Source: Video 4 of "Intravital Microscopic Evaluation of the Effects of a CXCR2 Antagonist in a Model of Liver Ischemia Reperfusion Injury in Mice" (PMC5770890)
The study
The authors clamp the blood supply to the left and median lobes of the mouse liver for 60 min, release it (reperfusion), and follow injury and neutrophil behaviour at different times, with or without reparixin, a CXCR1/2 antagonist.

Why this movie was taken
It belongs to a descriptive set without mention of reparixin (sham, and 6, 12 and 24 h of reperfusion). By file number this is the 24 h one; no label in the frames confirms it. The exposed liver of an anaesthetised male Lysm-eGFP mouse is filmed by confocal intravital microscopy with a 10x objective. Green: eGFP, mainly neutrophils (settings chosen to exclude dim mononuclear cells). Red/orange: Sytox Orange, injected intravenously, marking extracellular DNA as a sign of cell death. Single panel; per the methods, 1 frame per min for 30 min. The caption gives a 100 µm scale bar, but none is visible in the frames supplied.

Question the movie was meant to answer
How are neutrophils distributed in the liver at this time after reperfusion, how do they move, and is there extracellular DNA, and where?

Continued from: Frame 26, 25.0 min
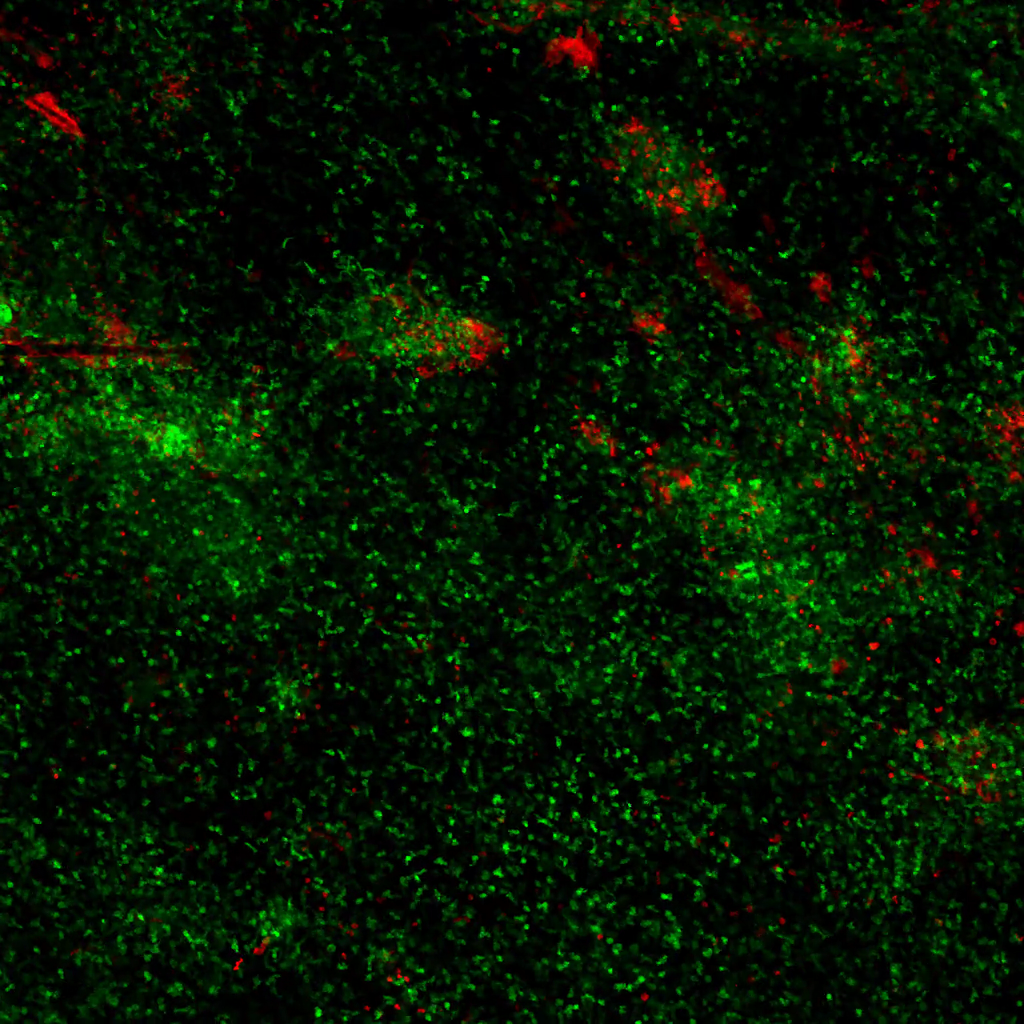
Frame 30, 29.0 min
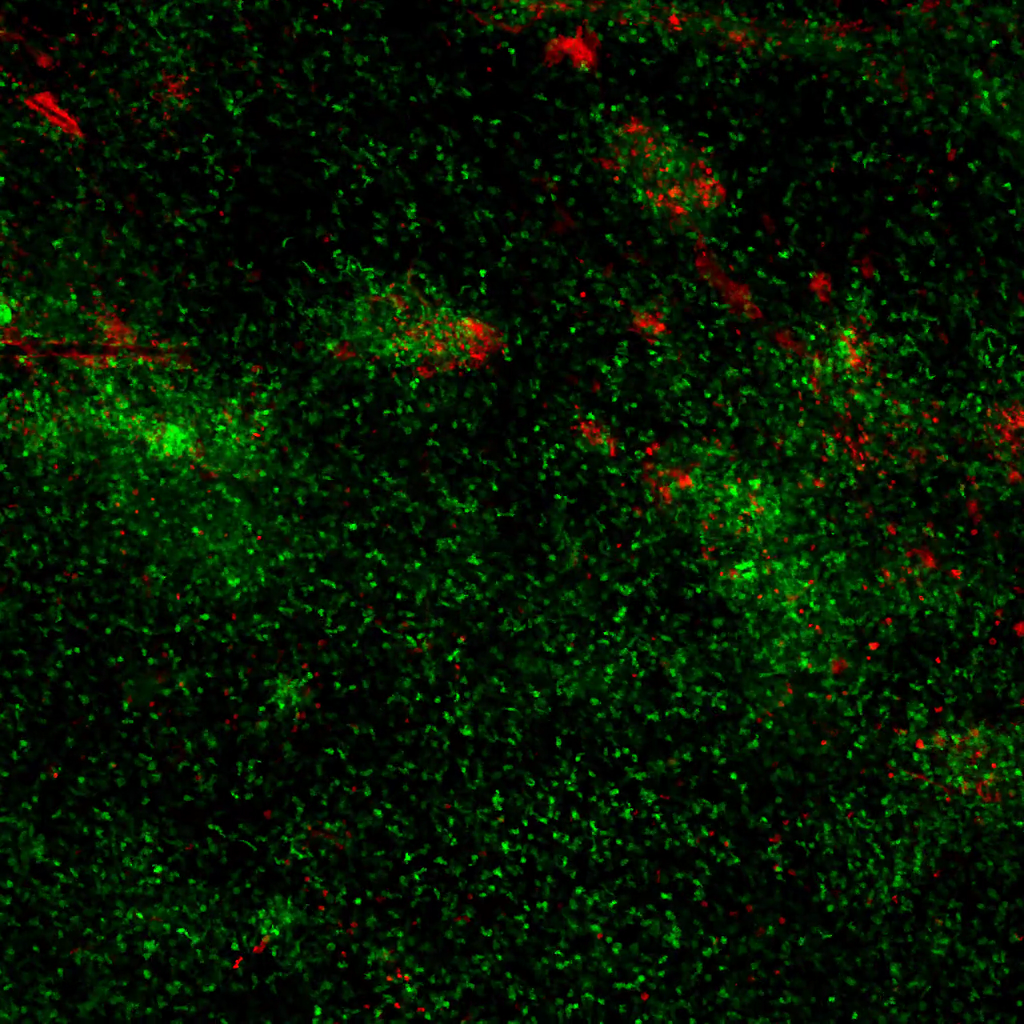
The neutrophil infiltrate persists largely as a fixed population, with small groups active at particular sites. In the large focus, the paired bars and the brighter group above them hold their places while their edges change slightly. In the sparser tissue, more than four in five eGFP-bright cells also stay put over these four minutes. One faint elongated eGFP-bearing structure there, with Sytox along one side, keeps its place too. It is about three neutrophil widths long, so it is more likely several cells in a row beside a dead vessel segment than one adherent cell.

A few neutrophils do reach dead tissue. Cells at the lower edge of the large upper Sytox patch at 25 min overlie it by 29 min, and they may be crawling onto it or passing above or below. No front of cells follows them. The Sytox patches and dots keep their pattern, with no visible wave of death or clearance. Neutrophils and macrophages do remove necrotic debris (PMC6962235), but probably more slowly than half an hour can show. The exposed DNA is patchy and only partly overlaps the infiltrate, consistent with established focal necrosis, although traps remain possible.

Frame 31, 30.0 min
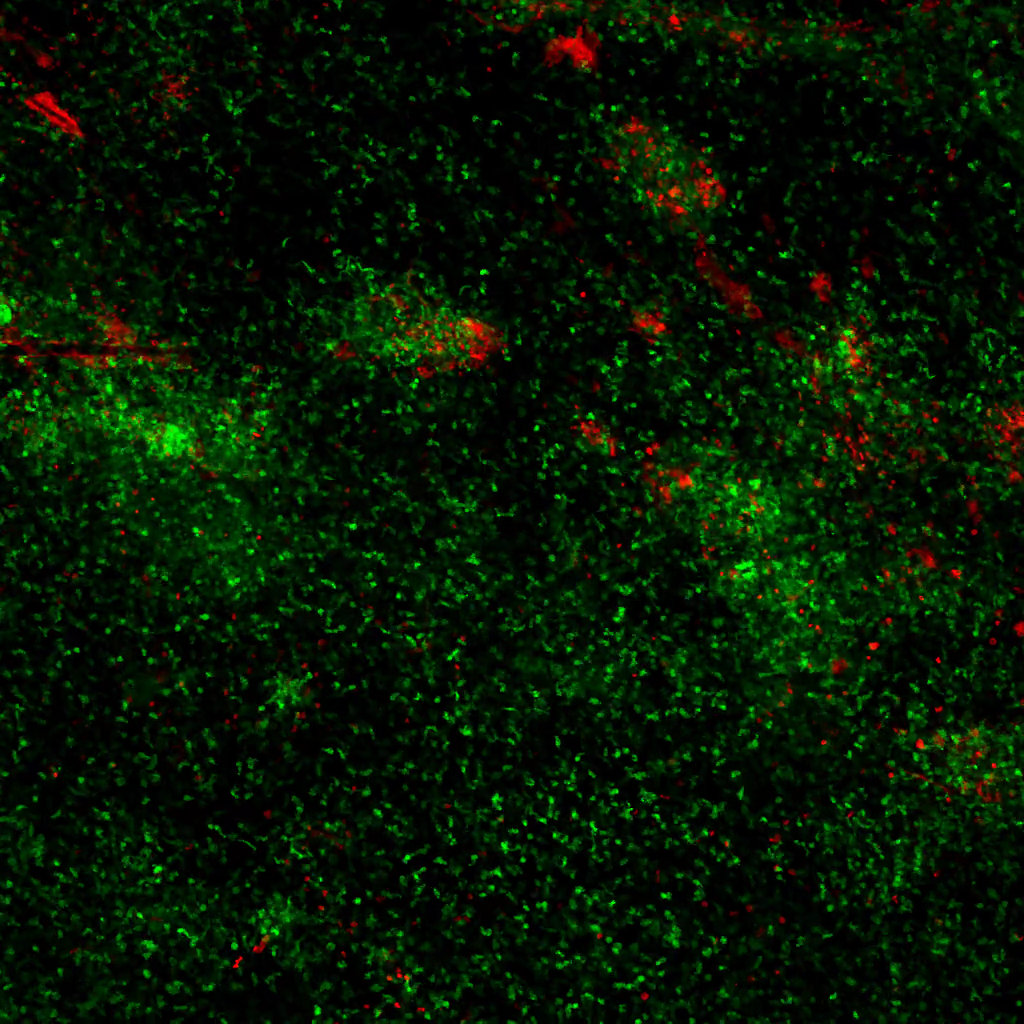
The neutrophils remain in local steady state through this last minute, with no new recruitment or dispersal. The compact focus near the paired Sytox streaks keeps its extent, more than nine in ten eGFP-bright cells hold their places with small changes of outline, and the Sytox dots stay fixed.

In the sparser tissue below that focus, a small, ragged neutrophil cluster persists with several Sytox dots along its edge, after brightening at its core over the preceding minutes. The neutrophils may have gathered around a few dead cells, a miniature version of the larger foci, or the dots may include neutrophils that died there. The cluster changes little in this minute, so any gathering is slow compared with an active swarm. Neutrophils at the lower edge of the large upper Sytox patch still lie over it.

The exposed DNA again neither spreads nor clears. The minute fits an established infiltrate around mostly earlier death, but cannot show how either formed.

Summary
After ischemia and reflow, hepatocytes and endothelium die and expose DNA. In other sterile liver injuries, chemokines and then formyl peptides from necrotic cells draw neutrophils through the sinusoids to dead tissue (PMC6962235). At 0 min the infiltrate is already established: eGFP-bright neutrophils occupy nearly the whole field and crowd several foci, while Sytox marks patches of dead tissue and scattered, probably nuclear, dots. Through 30 min most neutrophils are arrested, probably adherent: about 70% of cell positions are still occupied after 10 min and about half after 30 min (roughly 13% expected by chance), in foci and sparser tissue alike. A minority crawl, and the large foci keep their extent. Two small groups do concentrate. Two short eGFP bars in the large focus form by about 10 min and brighten until about 21 min, and a small cluster beside Sytox dots brightens at its core by nearly half. Most Sytox structures stay fixed, apart from shared dimming from about 10 min that partly recovers, probably focus or dye. The movie thus shows an injury maintained, not how it formed.

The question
Largely answered for distribution and movement. Neutrophils are widespread but uneven, with dense foci that only partly coincide with Sytox. Most barely move: among cells that can be followed, the median net displacement over 10 min is well under half a cell width and about 5% go beyond one cell width, though fast cells are under-counted. The direction of the crawling minority is unresolved. Extracellular DNA is present as patches, a segmented strip and scattered dots, in both neutrophil-rich and neutrophil-poor tissue. Its source, necrotic cells or neutrophil traps, is unresolved. In the same study's first movie, sham by file number, neutrophils are few and scattered. In the second and third, presumably 6 and 12 h, cells shift more from minute to minute, and in the second some dense clusters grow within the half hour, unlike here. With one field each and no label confirming the times, this suggests but cannot prove that the infiltrate settles by 24 h.

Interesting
1. The small neutrophil cluster beside Sytox dots in the sparser tissue brightens from 6 to 10 min and again from about 22 to 30 min, while the field stays level. It could be a slow, small swarm around dead cells, or a local change of depth. Low to moderate confidence. Faster z-stacks, with and without leukotriene B4 receptor blockade, would test it.

2. The large upper Sytox patch stays nearly free of neutrophils although dense foci lie nearby, yet single cells do reach it: one at its tip from 0 to about 11 min, others at its lower edge at 10 to 13 min and again by 29 min. Dead tissue may be poorly perfused or weakly attractive, but it is not wholly inaccessible if these cells lie on it and not above it. The patch also dims by about a fifth and does not recover as some others do, so slow clearance, dye loss and depth change all remain possible. A perfusion tracer with endothelial labelling and z-stacks would help.

3. The segmented Sytox strip between two foci may trace a vessel with dead endothelium or DNA-containing clot. Low to moderate confidence. CD31, platelet, fibrin and citrullinated-histone labelling, plus DNase, could separate these from traps.

